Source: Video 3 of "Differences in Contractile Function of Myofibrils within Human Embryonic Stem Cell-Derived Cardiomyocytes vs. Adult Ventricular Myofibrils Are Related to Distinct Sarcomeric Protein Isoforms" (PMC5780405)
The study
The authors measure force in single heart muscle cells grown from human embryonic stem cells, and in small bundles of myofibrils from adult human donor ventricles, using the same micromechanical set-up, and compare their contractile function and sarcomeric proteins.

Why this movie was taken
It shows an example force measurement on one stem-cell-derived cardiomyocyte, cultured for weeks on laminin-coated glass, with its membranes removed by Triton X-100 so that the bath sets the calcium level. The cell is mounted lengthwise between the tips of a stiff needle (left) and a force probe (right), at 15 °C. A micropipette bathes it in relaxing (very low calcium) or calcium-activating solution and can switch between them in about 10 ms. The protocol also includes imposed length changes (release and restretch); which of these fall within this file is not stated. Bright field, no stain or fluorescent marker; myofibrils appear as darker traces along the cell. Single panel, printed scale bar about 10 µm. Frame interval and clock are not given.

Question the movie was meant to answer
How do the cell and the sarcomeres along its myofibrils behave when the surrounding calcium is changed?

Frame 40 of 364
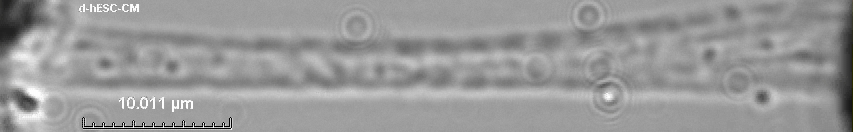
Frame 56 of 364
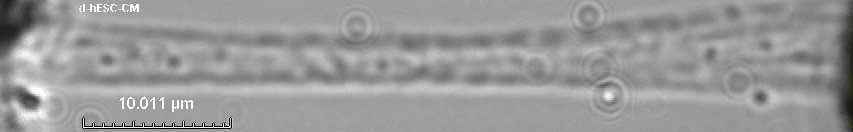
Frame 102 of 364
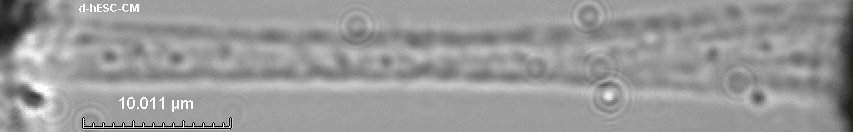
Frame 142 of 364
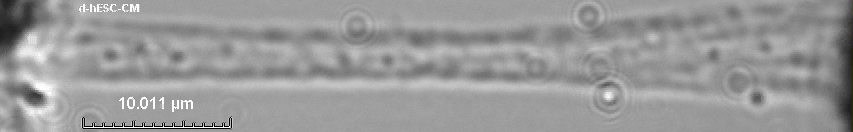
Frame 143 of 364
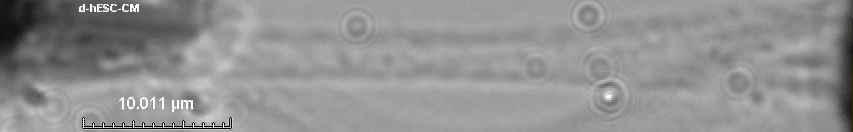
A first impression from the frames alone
Sarcomeres in series trade length, with the same winners and losers in both bouts of shortening. Seen: after frame 32 the dark segments on the probe side close up progressively, to 12-13% short by frame 254. Those nearest the needle are drawn out by 4-5%. After the release and restretch at frames 143-145, the same stretches shorten and lengthen again. Inference: position along this myofibril sets strength, through sarcomere assembly, cross-sectional area, isoform content or anchoring, rather than chance at each activation. A patchy maturation gradient in a stem-cell-derived cell would fit. So would a calcium or flow gradient along the cell, which the movie cannot exclude. The trade means an isometric force record from such a cell averages shortening and lengthening sarcomeres.

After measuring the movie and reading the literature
One end shortens; the mount mostly pays
In one skinned stem-cell-derived heart cell, calcium makes a myofibril stretch near the force probe shorten by about 12% while the soft needle attachment gives way and a stretch near the needle lengthens by about 4%, and the same zones move the same way after a brief release; why that end shortens was not tested.

Heart muscle cells pull through sarcomeres joined end to end. A cell held at both ends can keep every part at constant length only if all parts are equally strong and the grips do not yield. The first reader saw the probe end of one myofibril shorten while the needle end stretched, in the same places in both bouts.

What was not tested comes first. There is one cell, one activation and no reversal of cell or flow, so the cause is inferred. The full pattern is present in 1 of 3 mounted preparations.

The probe-side part is real. A 9.4 µm stretch shortens by 11.7%, against 0.07% static noise, over about 100 frames, and mostly recovers on relaxation. Arc length rules out in-plane tilt, and granule contrast argues against gross defocus.

The needle-side part needs narrowing. A 7.9 µm stretch lengthens by about 4%, but the reader's full 12 µm does not if the faint feature by the glue is included, and clear striations are absent there. The mount pays most: of 1.40 µm travelled by the inner end of the shortening zone, 0.80 to 1.11 µm is already present near the needle. The glue marker moves about 0.94 µm, and the tips were coated with silicone rubber. Lengthening of other parts of the cell supplies the smaller share.

The bouts agree by zone: -10.9 then -4.5% near the probe, +3.9 then +2.4% near the needle. They do not agree significantly by segment, and one segment reversed. The release undid only a third to a half of the change without ending activation. This is persistence, not two independent draws.

Is the probe end simply broader? In this cell broader zones do shorten more (12 zones, rho=-0.72), though neighbouring zones are not independent. In the labelled cell of Video 2 neither width nor alpha-actinin intensity predicts shortening (8 zones, p=0.42 and 0.26). That explanation stays leading but weak. Video 2 shares needle-side lengthening of 2.8%, yet its probe end is nearly flat. The adult bundle gathers from both ends, which argues against a calcium gradient fixed to the rig without excluding it.

The paper plots this cell's force, not its lengths, and mentions sarcomere lengthening for relaxation. Serial non-uniformity is known in mounted skeletal myofibrils and in stem-cell-derived cardiomyocytes, where it is argued to be largely stochastic. This is a sound but ordinary case. Its practical lesson, for this cell, is that a record called isometric includes about 10% local shortening and about 1 µm of end yield.

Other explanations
The first two compete with 'broader probe end' (45%) as the cause of unequal regions; figures are rough and total 100%.
(1) Patchy assembly or isoform content (about 25%): the needle side lacks clear striations, Figure 5D shows less regular Z-discs at one end of a mounted d-hESC-CM, and MLC-2a/v varies between cells. No isoform gradient along this cell is measured.
(2) Chance symmetry breaking kept by incomplete reset (about 20%): segment-level correlation is weak and one segment reversed sign. One activation cannot separate fixed strength from memory.
(3) Calcium or flow gradient (about 5%): against, laminar flow, about 10 ms switching, pCa 4.18, far on the plateau of Figure 2; pattern grows over about 100 frames; the adult bundle in the same rig gathers from both ends. Not excluded.
(4) Focus, out-of-plane tilt or tracking (about 5% for the probe side, higher for the needle side): arc length and x agree (-11.7 vs -11.4%), static noise 0.07%, granule contrast roughly held. Pure tilt would need about 28 degrees (calculation).

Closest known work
Nearest, opened: PMC13574337. hiPSC-CM sarcomeres compete in a tug-of-war, some lengthening beyond rest during contraction. Same: units in series trade length under load. Differs: beating intact cells on gels; heterogeneity ranges from stochastic to static and is argued to be largely stochastic. Left as new: only that in one mounted, skinned cell, broad zones kept their sign across a release within one activation, with most slack from the mount. That paper also describes the older view of weak sarcomeres stretched by strong neighbours.
PMC4821266 (opened): rabbit skeletal myofibrils between needle and cantilever, non-uniform sarcomeres in isometric activation (SD 0.7 µm). Same: fixed-end activation is non-uniform. Differs: skeletal, longer lengths, no stem-cell-derived cells.
PMC10312908 (abstract only): sarcomere length variability in relaxed rat myocytes. PMC5725405 (abstract only): non-uniformity on activation in whole muscle. PMC10355805 was not readable.

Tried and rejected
Segment-level bout correlation: not significant. Width or alpha-actinin content as predictor of shortening in Video 2: not significant. Resting spacing as predictor outside the probe zone: none. Tracks at x 158-163, 203, 233-238, 340-386 and 701 dropped for jumps or the fixed dust ring near x=357. Patch tracking on featureless edges used only as a rough guide. Video 4 needle-end tracking failed twice. No duplicate frames; very large frame differences only at the release frames.

